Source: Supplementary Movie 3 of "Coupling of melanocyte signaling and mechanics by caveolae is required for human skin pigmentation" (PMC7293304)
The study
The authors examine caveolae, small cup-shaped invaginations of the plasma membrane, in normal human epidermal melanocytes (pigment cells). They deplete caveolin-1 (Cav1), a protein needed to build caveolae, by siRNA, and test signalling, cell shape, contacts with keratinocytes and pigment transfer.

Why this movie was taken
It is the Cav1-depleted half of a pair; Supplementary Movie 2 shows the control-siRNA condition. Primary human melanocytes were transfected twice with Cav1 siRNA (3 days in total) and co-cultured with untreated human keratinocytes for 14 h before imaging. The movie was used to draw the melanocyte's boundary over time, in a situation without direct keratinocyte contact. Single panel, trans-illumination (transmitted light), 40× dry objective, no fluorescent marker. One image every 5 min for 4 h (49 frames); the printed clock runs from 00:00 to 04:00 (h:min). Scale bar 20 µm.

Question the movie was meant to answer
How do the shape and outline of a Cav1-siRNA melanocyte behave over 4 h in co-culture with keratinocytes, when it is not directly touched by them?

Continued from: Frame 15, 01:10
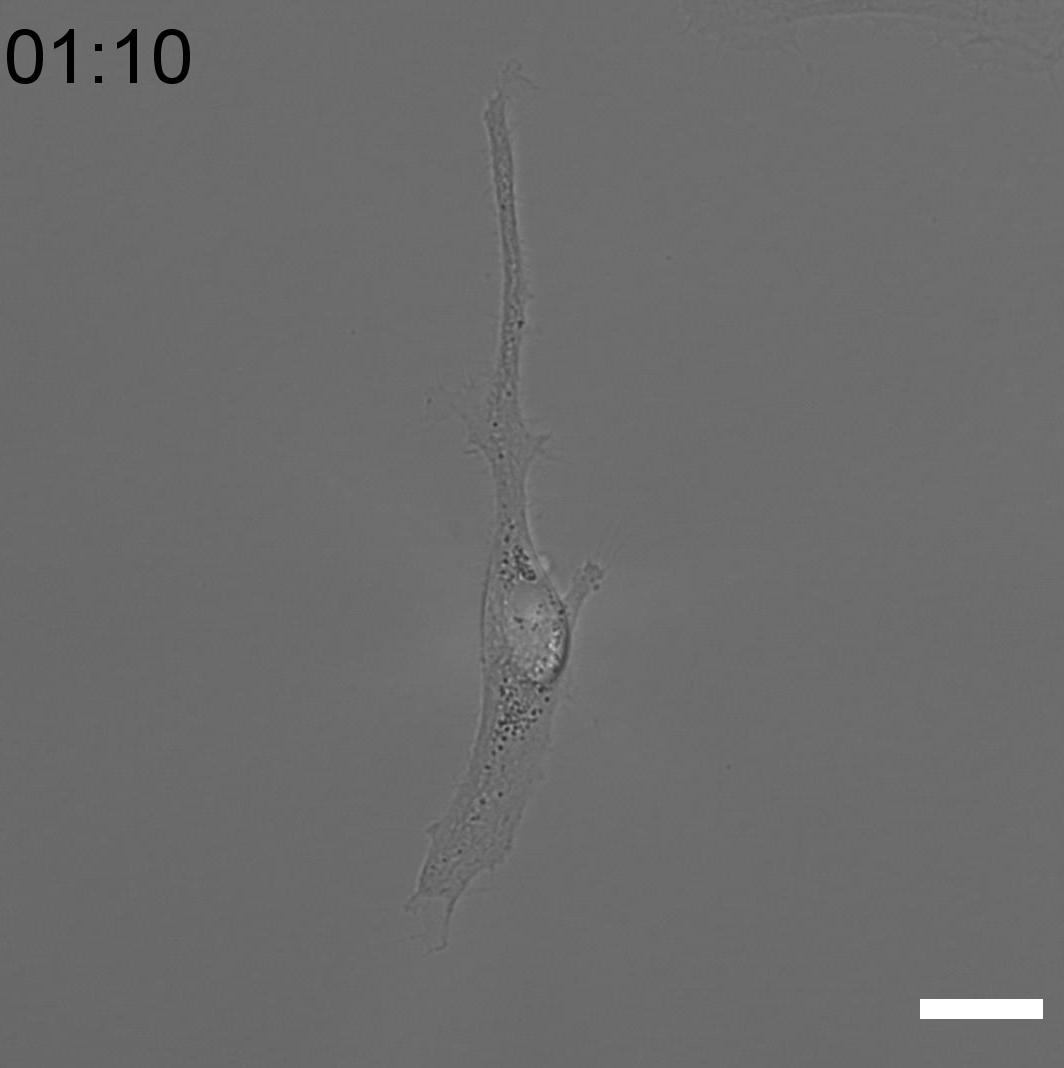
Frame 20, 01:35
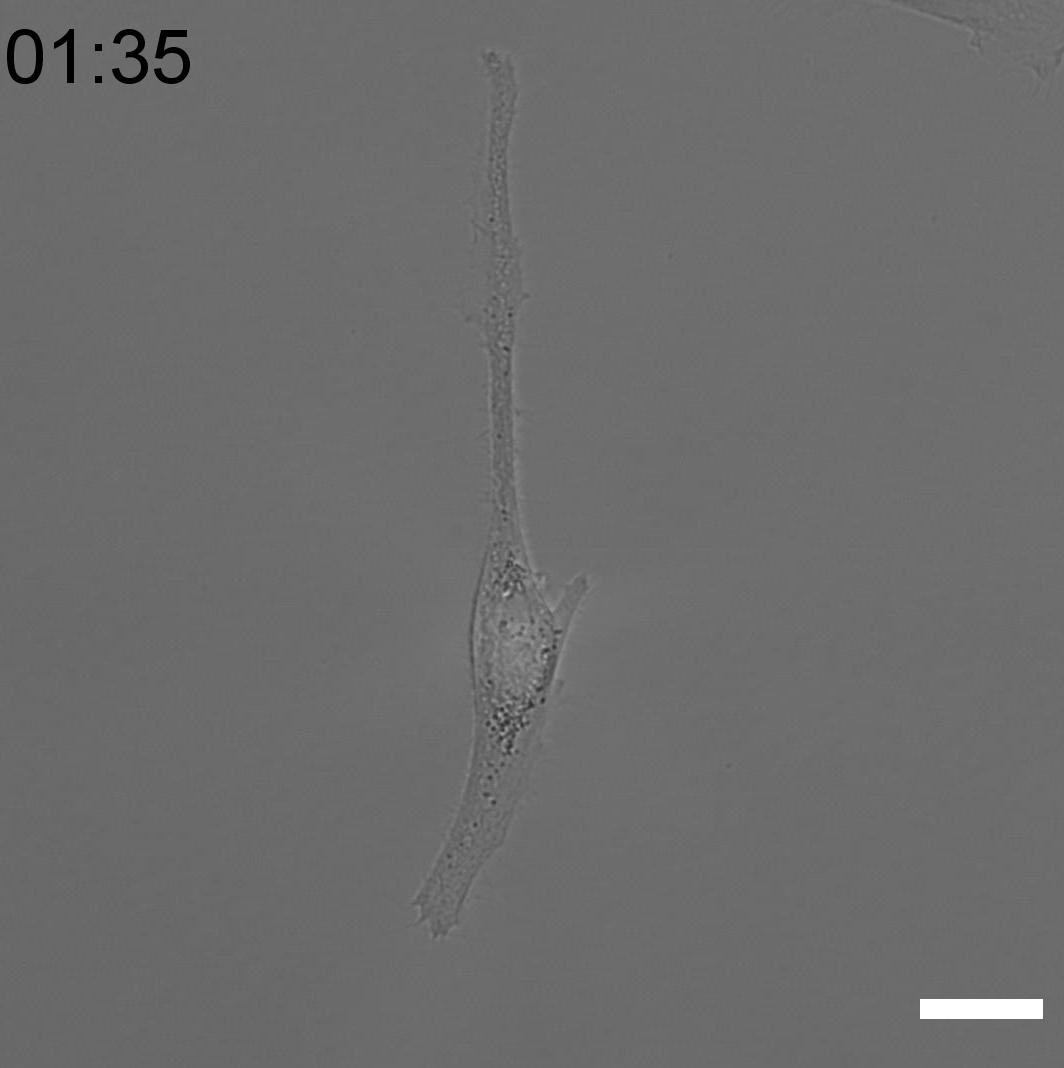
The Cav1-depleted melanocyte drops its new side protrusions and returns to a simple bipolar form, putting growth back at its tips. At the slender process's neck, the larger flare condenses by 01:15 into a narrow branch. Its end holds almost still until 01:25, then it collapses into the shaft within 5 min, suggesting that an adhesion gave way under contraction. The smaller opposite flare shrinks earlier. The neck straightens and thins, while the outer shaft widens and its solid tip advances about 7 µm, filling in where the faint veil lay. Cytoplasm squeezed from the neck could contribute, alongside actin growth at the tip.

At the broader process, membrane fills between the spikes by 01:15. The process then narrows to a toothed end without gaining reach, as the cell body moves 2–3 µm toward it.

The flank strand's end loses its granule club, frays, then becomes a smooth finger, still within 2–3 µm of its earlier position. It persists, but its promise as a growing branch is weaker. No other cell touches this one.

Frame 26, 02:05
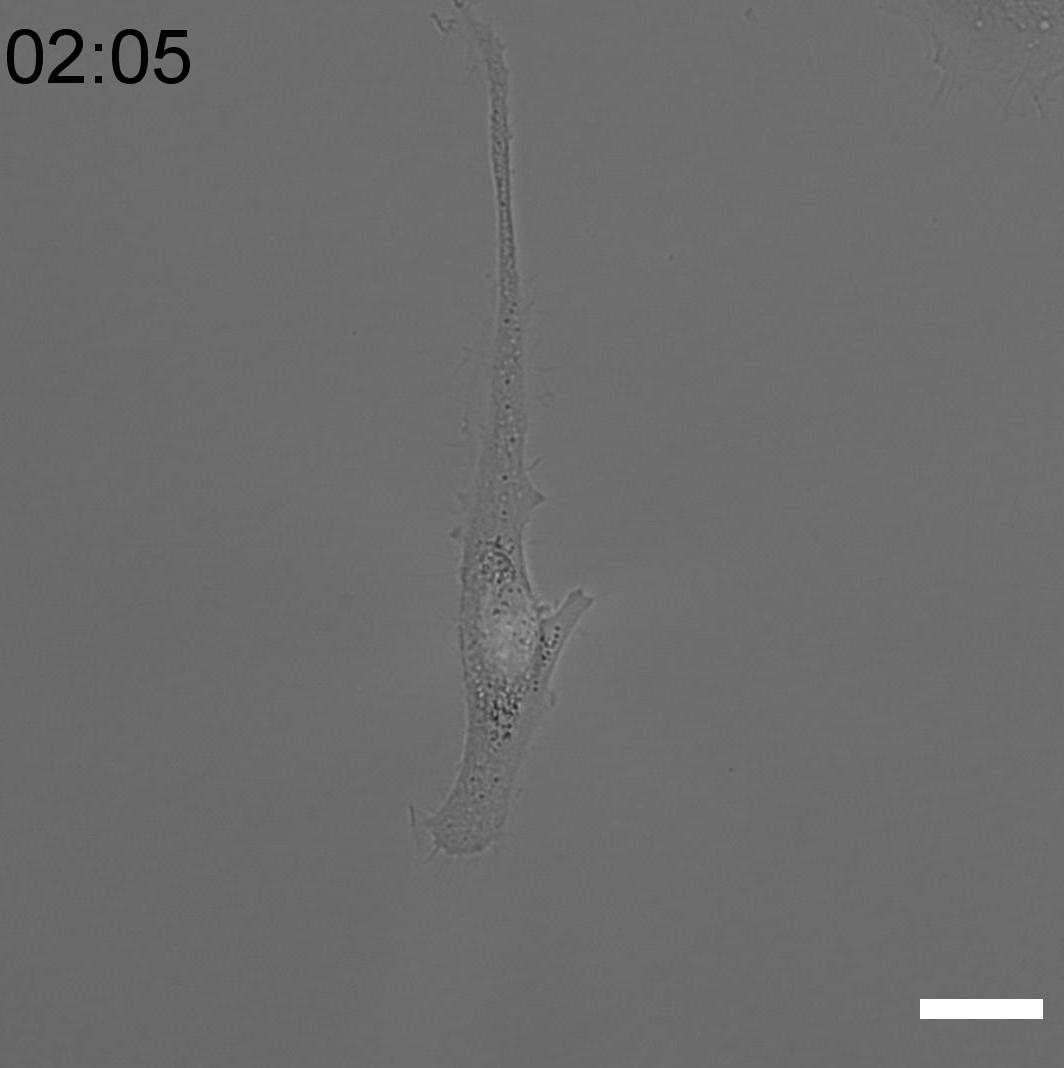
The Cav1-depleted melanocyte switches to retracting its broader process while the opposite one elongates, a polarity shift without visible contact. The broader process loses only about 3 µm by 01:45, then about 10 µm by 01:55, trailing fine probable retraction fibres. This slow-then-fast course suggests contraction overcoming weakening adhesions. Its end then stops and, by 02:05, spreads into a rounded lamella, probably as actin protrusion restarts.

The nucleus moves about 3 µm toward the broader process until 01:50, then reverses by about 5 µm as the neck opposite it broadens and sprouts fringed corners. The outer slender shaft thins while its tip advances at least 8 µm to the field edge, so contact beyond it cannot be excluded. Cytoplasm released by retraction may help fill the neck.

The flank finger frays at 01:45–01:50, then condenses, its end almost fixed. Granules now line its base, partly reviving the branch idea, although the receding body may simply have left them there.

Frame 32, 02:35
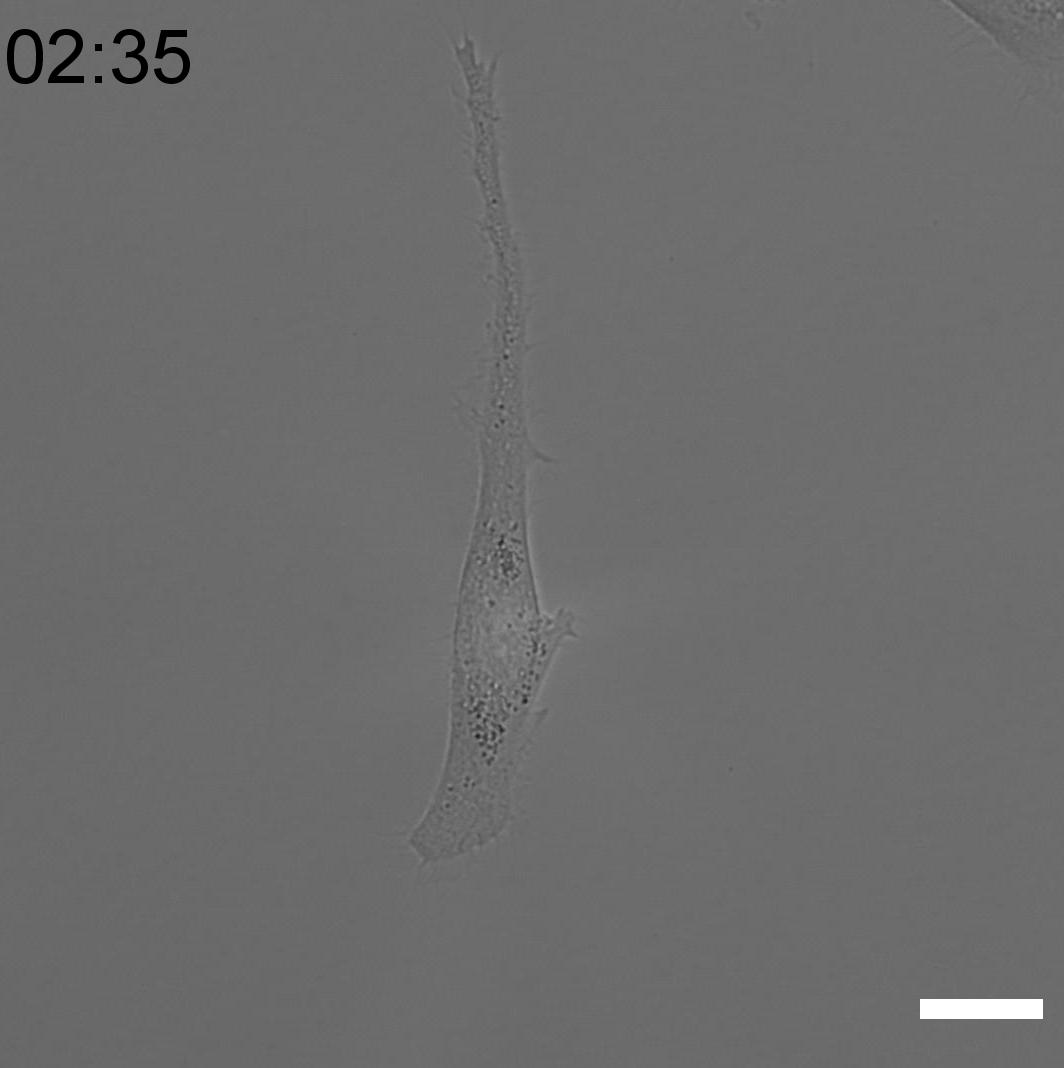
The Cav1-depleted melanocyte reverses last interval's shift: its slender process now retracts while the broader one mostly reshapes in place. The slender tip stays at the field edge until about 02:25, then draws back roughly 5 µm by 02:35. Its outer shaft widens and turns wavy behind a forked, spiky end, as if adhesion was lost and shortening bunched up the cytoplasm. The tip is now free inside the field, though an earlier contact beyond it remains possible.

The broader process spreads into a two-cornered foot by 02:20. One corner then reaches sideways and the other withdraws by 02:30, leaving a blunt, oblique end with barely 1 µm more reach.

The long-lived flank finger shortens as the cleft between it and the body fills in. Its formerly steady end slides about 5 µm, so its adhesion probably slipped or turned over. Its granules now line the cell margin, weakening the branch idea. The fringed neck corners smooth out, leaving one curved spike farther along. The cell remains bipolar and plastic.

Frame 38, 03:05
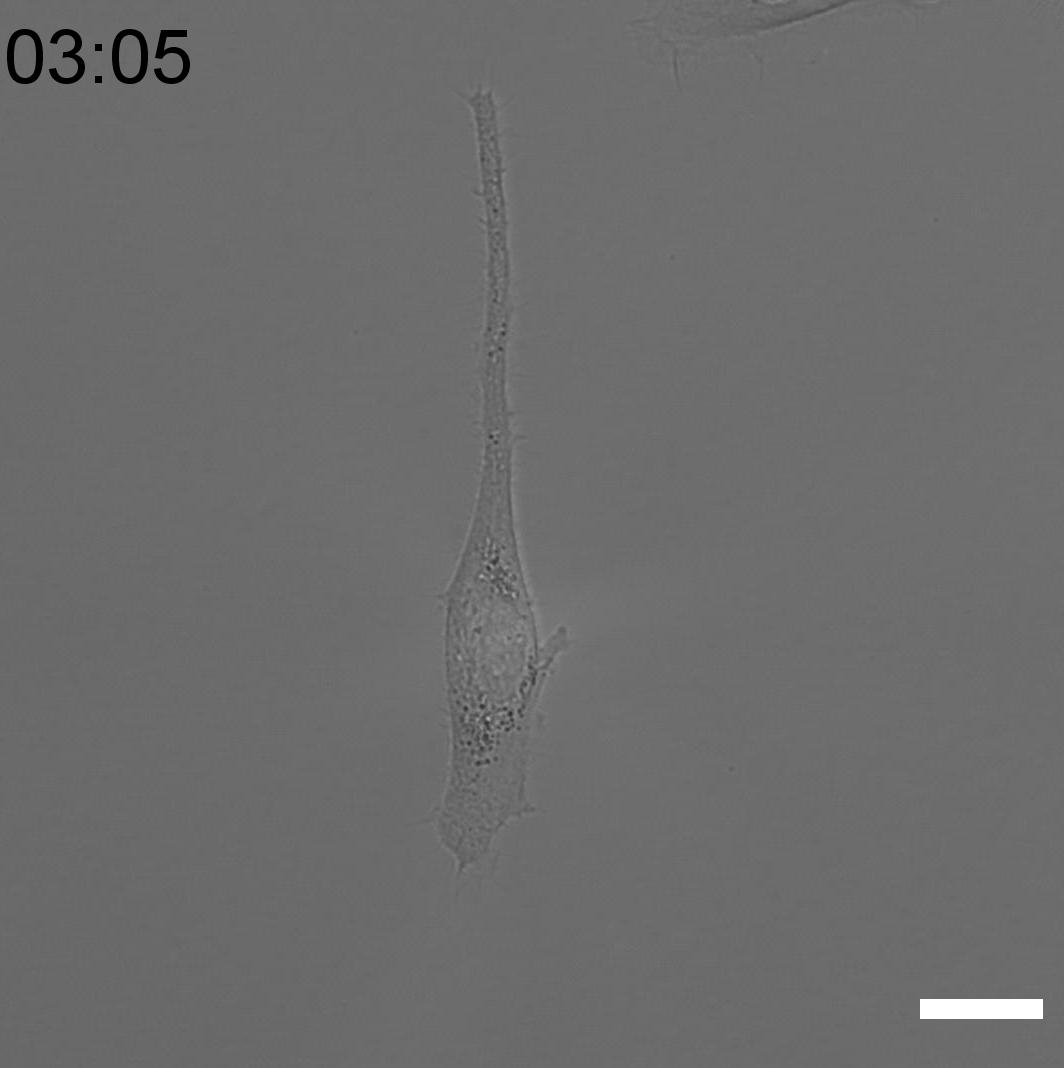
The Cav1-depleted melanocyte keeps shortening its slender process, then steadies it. The tip draws back about 8 µm, roughly half within the first 5 min, and holds from about 02:55. The formerly wavy shaft straightens and the neck narrows sharply by 02:45, probably because contraction takes up slack against the remaining adhesions and moves cytoplasm into the body.

As the neck narrows, the body's shoulder opposite the flank finger puts out a fringed flare by 02:45. It becomes a pointed horn of about 6 µm by 02:50 and is almost absorbed by 03:05. The edge there carried only fine spikes at 02:40, and the flare reaches well beyond it while the body edge does not draw in, so this is brief protrusion, probably actin-driven; contraction of the neck could then have sharpened it.

The flank finger's end stays within about 2 µm while its cleft reopens by 6–8 µm, so its adhesion seems to have re-secured after the earlier slip. The broader process swaps its oblique foot for a central point between two spiked corners, turning without gaining reach.

Another cell's spiky edge is now about 25 µm from the slender tip, but retraction began before it neared and no contact is visible.

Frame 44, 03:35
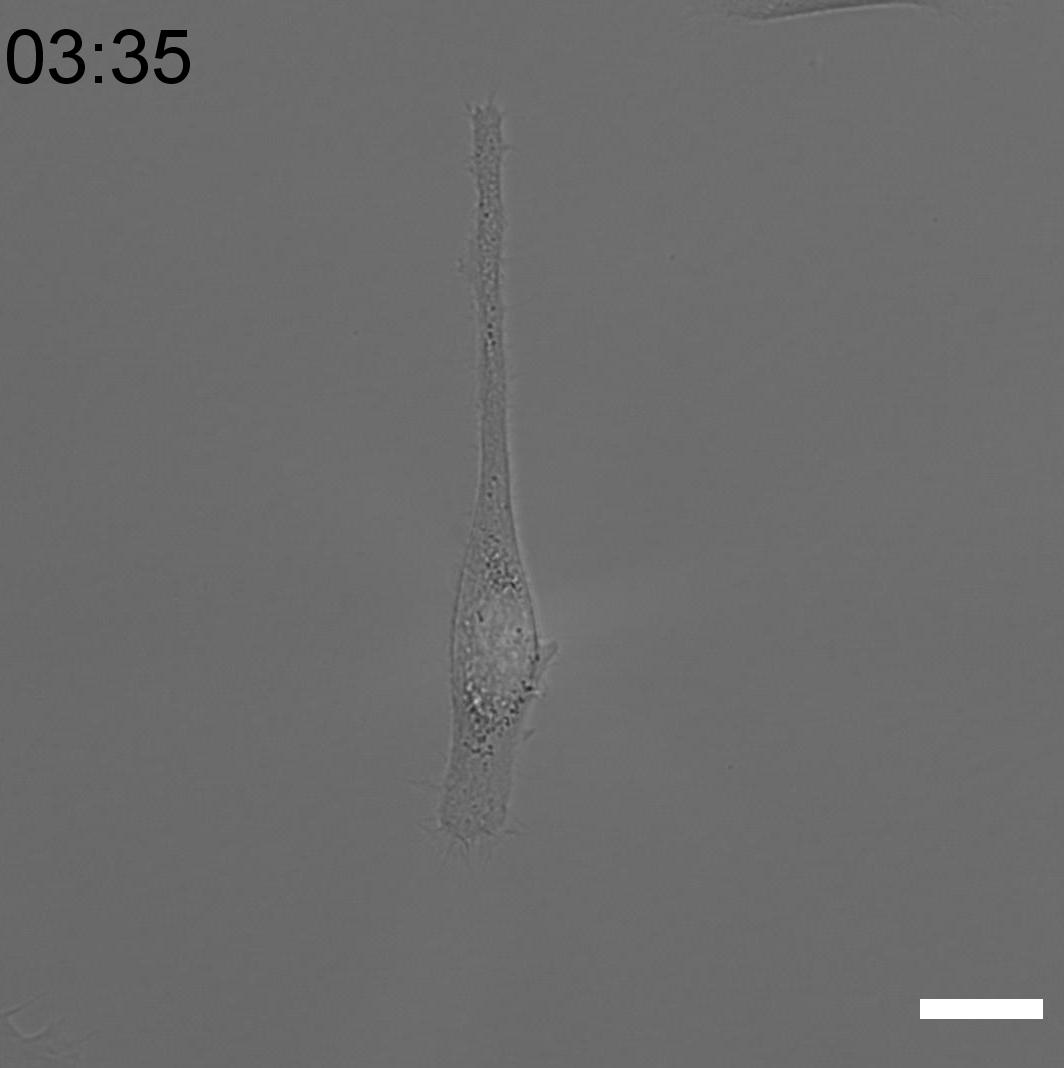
The Cav1-depleted melanocyte simplifies its outline and draws in both ends, shortening from about 126 to 119 µm. The broader process absorbs its spiked corners and central point within about 10 min, becoming a smooth, rounded lobe that retreats roughly 4 µm. It then nearly stops, squares off by 03:30 and radiates fine spikes by 03:35. Contraction after adhesions at the points let go, followed by fresh filopodia, would probably explain this; some spikes may be retraction fibres.

The slender tip flares at 03:15 and sends a thin horn sideways, away from the neighbouring cell. By 03:35 the horn is gone and the tip has retreated about 3 µm, so the earlier hold was only a pause. The neighbour moves farther off, with no visible contact.

The flank finger shrinks to a 3 µm stub as its cleft closes and its end slips about 3 µm, while a small rounded knob, possibly a bleb, appears lower on the same flank by 03:20. Granules stay at the cell margin, further weakening the branch idea. The nucleus barely shifts, so the remodelling is mainly peripheral.

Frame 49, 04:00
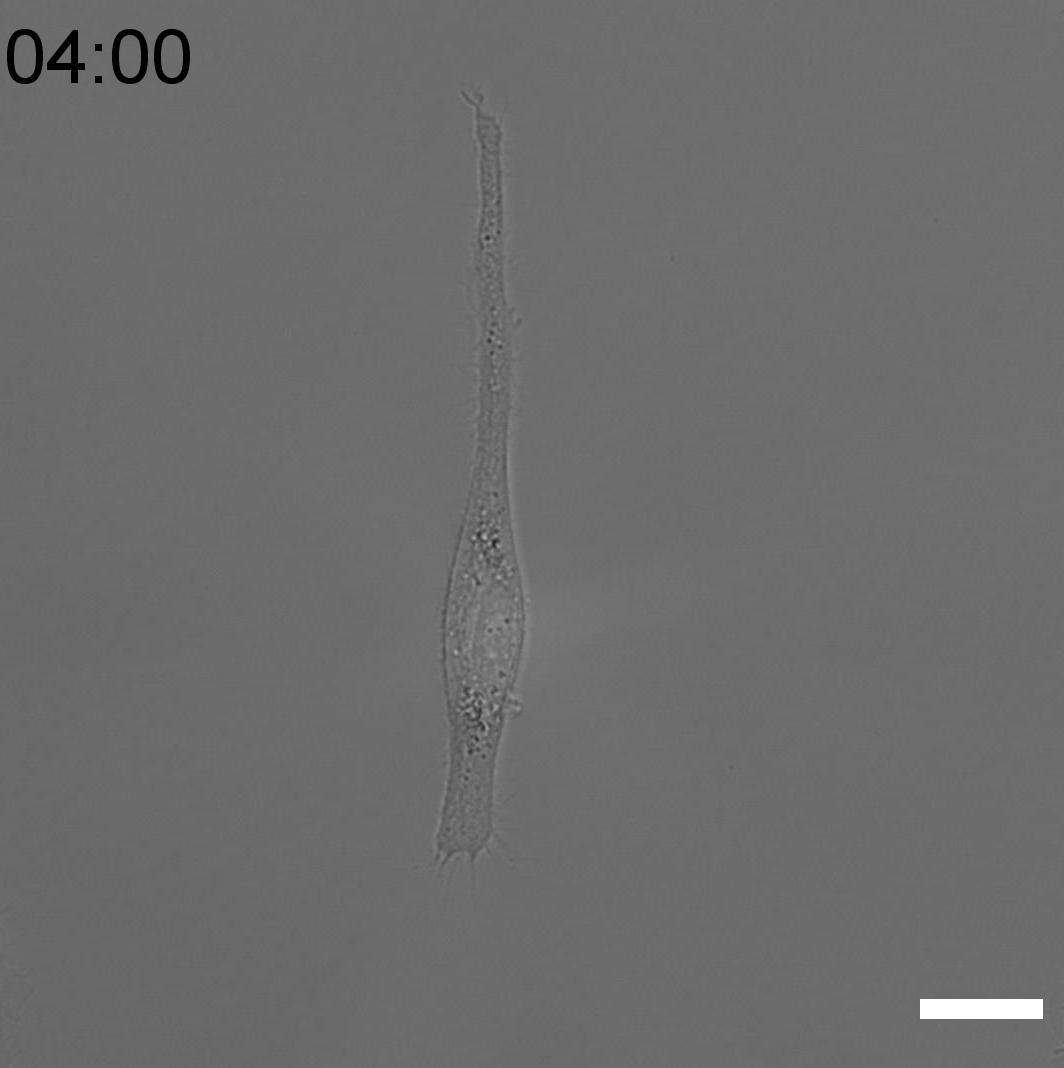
The Cav1-depleted melanocyte reverses its retreat at the broader process and finally gives up its flank finger. The broader end advances about 5 µm by 03:45, then stalls, narrows between toothed points and slips back 1–2 µm by 04:00. Ahead of it, a very thin veil and a fine spike reach 10–15 µm farther at 03:40–03:50, but the veil does not fill in and only shorter spikes remain at 04:00. Because the edge advanced into the zone of spikes seen at 03:35, most of these were probably filopodia leading renewed actin growth. The later scalloping suggests contraction between held points.

The flank finger persists at 03:40 but is absorbed by 03:45, leaving only small rounded knobs lower on that flank, possibly blebs or membrane remnants. The granules at that margin have drawn back into the cluster at the base of the broader process, so the finger never became a branch.

The slender end slips back 1–2 µm, flares at 03:50, then sends out a crooked spike of about 4 µm at 04:00. The neighbouring cells have left the field.

After 4 h the cell is still bipolar and about 120 µm long, excluding that spike: its edges keep remodelling, but no side branch lasts. Whether Cav1 loss causes this needs the control movie.

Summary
The Cav1-depleted melanocyte keeps a bipolar form, probably by balancing actin-driven protrusion and adhesion against cortical contraction, with microtubules supporting its two processes. From 00:05 to 00:55 its broader process turns sideways through spikes filled by thin sheets, then straightens by 01:10. Flares at the neck of the slender process arise at 01:05 and are gone by about 01:30. The broader process retracts about 10 µm between 01:45 and 01:55 while the slender tip nears the field edge, reaching it by about 02:00. From about 02:25 the slender process shortens instead, pausing near 03:00, and both ends draw in by 03:35. The broader end then readvances about 5 µm by 03:45. A flank finger, probably adhesion-anchored, lengthens as the body leaves it, slips before 02:35 and is absorbed by 03:45. Length rises from about 125 to about 145 µm around 01:30–01:45, then falls to about 120 µm.

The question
Without visible contact, this Cav1-siRNA melanocyte changes its outline continually but keeps its basic shape: two opposite processes and a spindle-shaped body. Spikes, sheets and side protrusions form at the tips, neck, shoulder and flank, yet none becomes a lasting dendrite; compare 00:30 and 01:10 with 00:00 and 04:00. The control-siRNA cell of Supplementary Movie 2 starts differently, with three long processes and a shorter one. It withdraws one long process by about 01:55, absorbs the short one later and is also nearly bipolar by about 02:45. In this pair the control therefore changes its overall shape more, whereas the Cav1-siRNA cell remodels around a fixed plan; but a bipolar shape and side protrusions that do not last are not peculiar to Cav1 depletion. In migrating epithelial cells, caveolae promote rear retraction through RhoA/ROCK signalling [PMC11509677]; here a 10 µm retraction in 10 min still occurs. One cell per condition, with different starting shapes, answers the question only partly. Depletion in this cell is not visible, and contact beyond the field edge around 02:00–02:20 cannot be excluded.

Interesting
1. The nucleus and broader process shift about 15 µm sideways, while the slender tip grows out to the field edge and returns to within about 6 µm of its start. I am confident of the shift, since background specks drift less than 2 µm. The tip is not a fixed pivot. One dark granule in the slender shaft, probably the same one throughout, moves only about 3 µm from 02:25 to 03:35 while the tip retreats about 16 µm. Shortening is therefore probably concentrated in the outer segment, with the shaft behind it held by adhesions. Paxillin imaging with traction-force microscopy, or laser release along the shaft, would test it.

2. Pigment granules line the broader process out to about 30 µm from the nucleus's centre at 00:00, but mostly to about 20 µm by 04:00. The process itself shortens from about 50 to 37 µm, and roughly a fifth of its granules lie in its outer half at both times. Retraction may therefore explain much of the apparent clustering, without a switch to inward transport. My confidence is moderate for the pattern and low for the mechanism. Fast tracking with labelled melanosomes, actin and microtubules, in control and depleted cells, would separate these.

3. The two ends retract in alternation around 01:45–02:35, but together by 03:35. They may share membrane tension or contractile signals only loosely. Confidence is low from one cell. Cross-correlating tip positions across many cells, with tension probes and local Rho activation, would test this.

